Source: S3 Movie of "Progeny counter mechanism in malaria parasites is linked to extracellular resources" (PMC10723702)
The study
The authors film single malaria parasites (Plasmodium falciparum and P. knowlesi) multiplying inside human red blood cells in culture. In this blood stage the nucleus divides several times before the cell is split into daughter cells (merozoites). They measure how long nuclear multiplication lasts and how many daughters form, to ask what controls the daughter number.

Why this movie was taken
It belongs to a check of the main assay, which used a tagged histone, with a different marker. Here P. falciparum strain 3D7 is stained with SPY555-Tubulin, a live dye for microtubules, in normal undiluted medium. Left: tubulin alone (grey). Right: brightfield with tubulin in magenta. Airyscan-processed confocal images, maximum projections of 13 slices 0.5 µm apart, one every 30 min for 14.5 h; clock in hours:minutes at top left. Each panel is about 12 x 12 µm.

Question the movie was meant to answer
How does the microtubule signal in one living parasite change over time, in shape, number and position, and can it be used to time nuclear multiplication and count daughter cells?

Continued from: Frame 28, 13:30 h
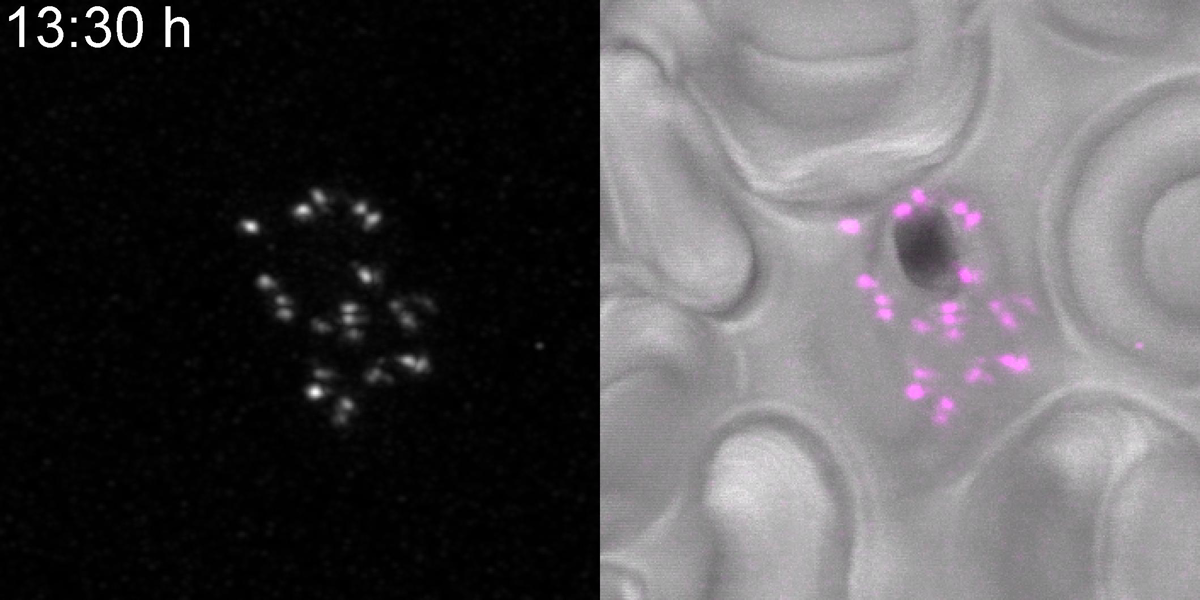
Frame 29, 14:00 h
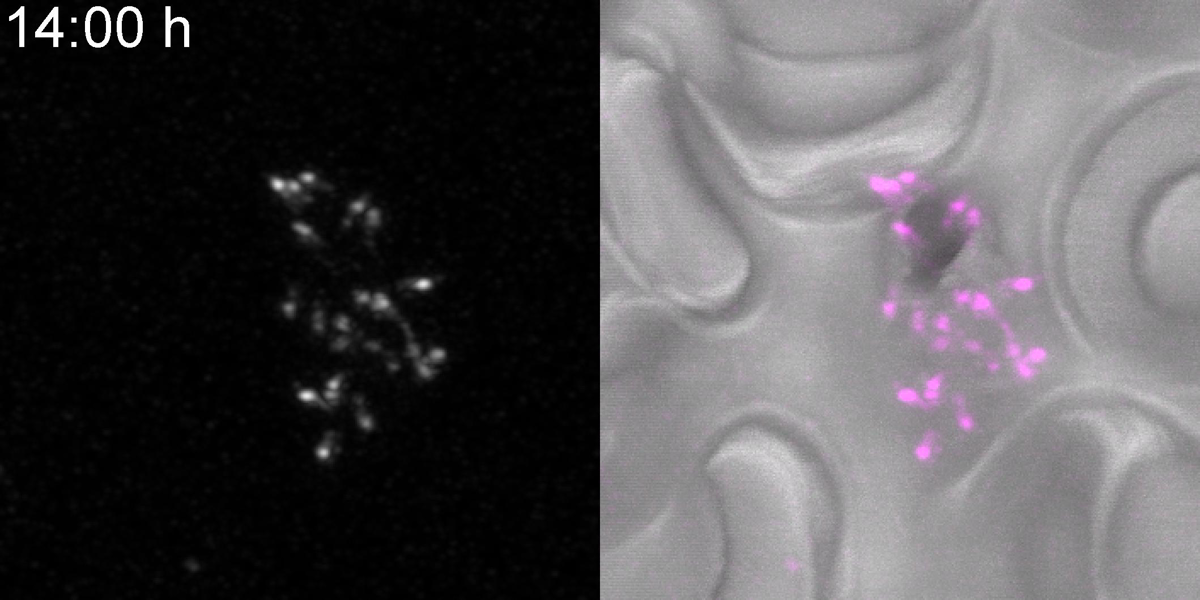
The parasite is now probably building merozoite cytoskeletons: many of its microtubule foci have become comets, each with a bright head and a fainter tail roughly 0.5 µm long. Most clear comets at the edge of the group point their heads outward and their tails inward. This fits subpellicular microtubules growing from an apical end toward the rear of each daughter; in other work, merozoite apices face the schizont surface. It also favours reading the 13:30 bars and V as early subpellicular microtubules.

The count holds at roughly 22–24, supporting the plateau. One beaded line over 1 µm long joins foci on the flank away from the pigment; it could be aligned tails of neighbouring daughters or, less likely, a late spindle.

The foci now span about 5.5 µm along the parasite's long axis, up from 4.5 µm, and the haemozoin has become a wedge, suggesting reshaping or turning. Daughter membranes are not resolved, so segmentation is inferred and neither complete separation nor egress is shown.

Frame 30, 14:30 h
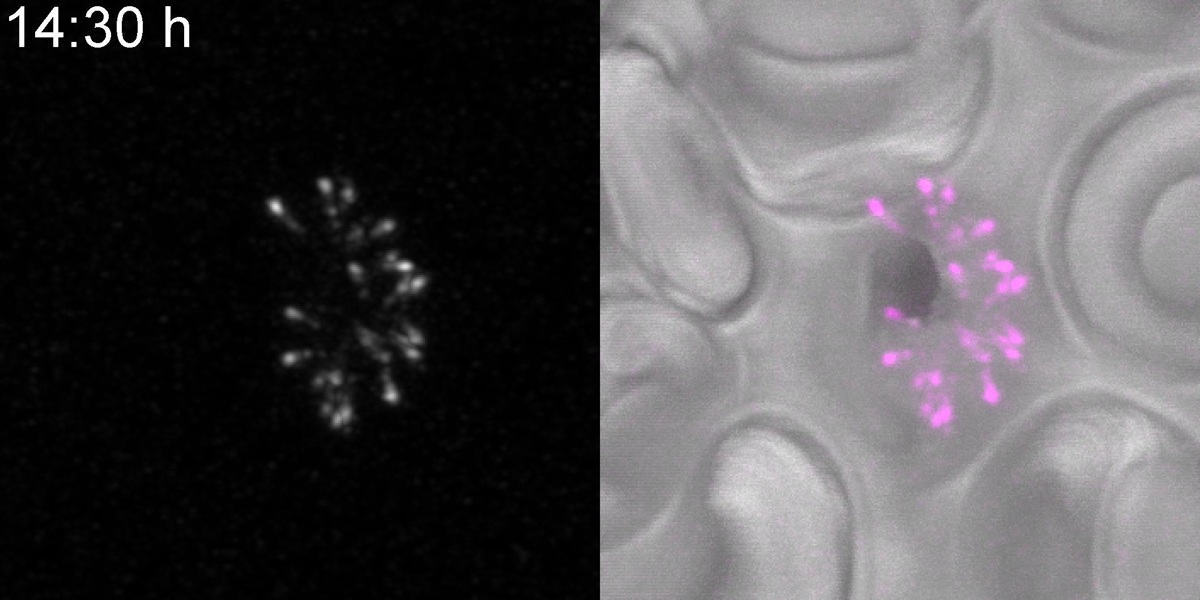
The parasite is now probably well into forming merozoites around a shared centre: its tubulin comets have turned into a rosette, most with bright heads outward and tails, now about 0.7–0.8 µm, pointing inward. In other work, the longest subpellicular microtubule of a merozoite averages about 1 µm (PMC10727503). This strengthens the reading of such microtubules running back from each daughter's apical end, since spindles would not share this radial polarity. The beaded line at 14:00 is gone without a rise in count, in keeping with aligned tails, although a finishing spindle remains possible.

I count roughly 21–23 comets and foci, so the plateau since about 12:00 holds. The haemozoin lies at one side of the rosette, probably where the residual body will form; turning could contribute.

Tubulin thus gives a usable daughter count of about 22 late on, though overlap leaves some doubt. Timing is looser. The hemispindle's collapse at 03:00–03:30, which elsewhere marks the first DNA replication (PMC10470535), to the loss of the last pole-to-pole bridge at 12:30–13:00 gives 9–10 h; counting only from the first clear spindle elongation at 07:00 gives about 6 h. Daughter membranes are unresolved, and the comets stay grouped, so egress is not seen.

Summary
The parasite multiplies nuclei in shared cytoplasm before building daughters, and it rebuilds its microtubules for each task. It began as a trophozoite with no distinct array (00:00), then formed a 2–3 µm line, probably a hemispindle (by 02:00). This compacted by 03:30–04:00, reopened as a faint spray at 05:00 and gathered again at 06:00. A thin line at 07:00, probably an elongating spindle, gave way to four foci by 07:30–08:00, probably four nuclei. Foci then brightened and faded out of step, as expected of asynchronous nuclear cycles. At 11:00–11:30 about 11–13 clusters brightened together, resolving into 20–22 mostly paired foci by 12:00, probably the last divisions. The number then stayed level while the pairs opened and the last bridge was lost by 13:00. Foci became comets at 14:00 and a rosette with heads mostly outward at 14:30, best explained by subpellicular microtubules in forming merozoites. Nuclei and daughter membranes are not labelled, and egress is not seen.

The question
The movie answers partly. The microtubule signal clearly changes from none (00:00) to one line (02:00), one compact body (06:00), four foci (08:00), paired foci spread through the parasite (12:00), ordered foci (13:00) and a radial rosette (14:30). Daughter counting works late: 12:00–14:30 gives about 22, with an error of a few from overlap. Earlier focus number does not reliably give nuclear number. Timing is usable but depends on the start chosen. The end lies near 12:30–13:00. The hemispindle's collapse at 03:00–03:30, which elsewhere coincides with the first DNA replication (PMC10470535), gives 9–10 h; the first clear spindle elongation at 07:00 gives about 6 h, but may not be the first division. One cell without a DNA marker cannot settle this.

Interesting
1. The first compaction reopened 1–2 h later (04:00, 05:00, 06:00). Compact first spindles elsewhere last roughly 100–130 min before extending (PMC10180636), so the parasite may have divided unseen. Alternatively an extension may have failed, as happens repeatedly in parasites depleted of the plaque protein PfSlp (PMC10180636). The reopening is clear; its cause is uncertain. Filming tubulin with centrin and nuclear markers every 2–5 min, at low light, would test this; live DNA dyes can themselves slow mitosis (PMC8473725).

2. One elongated line was followed by four foci within 30–60 min (07:00–08:00). The foci lie too far apart for the poles of ordinary short spindles and later change independently, which favours four nuclei, two overlapping spindles at 07:00 and a missed earlier division. Very early plaque duplication in two daughter nuclei remains possible. Confidence is moderate for four nuclei and low for the route. The same imaging, or expansion microscopy of fixed parasites at this stage, would pair foci with nuclei.

3. Microtubule sites brightened together at 11:00–11:30 after uneven behaviour. A shared cytoplasmic signal, such as a kinase, could align the last divisions with daughter building. In other work plaques become nearly synchronous as segmentation begins (PMC10727503), yet electron microscopy reports an asynchronous final nuclear division (PMC7302870). Confidence is moderate for the brightening, low for the cause; total signal keeps rising to 14:00, so an upward shift in dye uptake is possible. Many cells should be filmed with a tagged tubulin or spindle protein, adding reversible kinase inhibitors just beforehand.

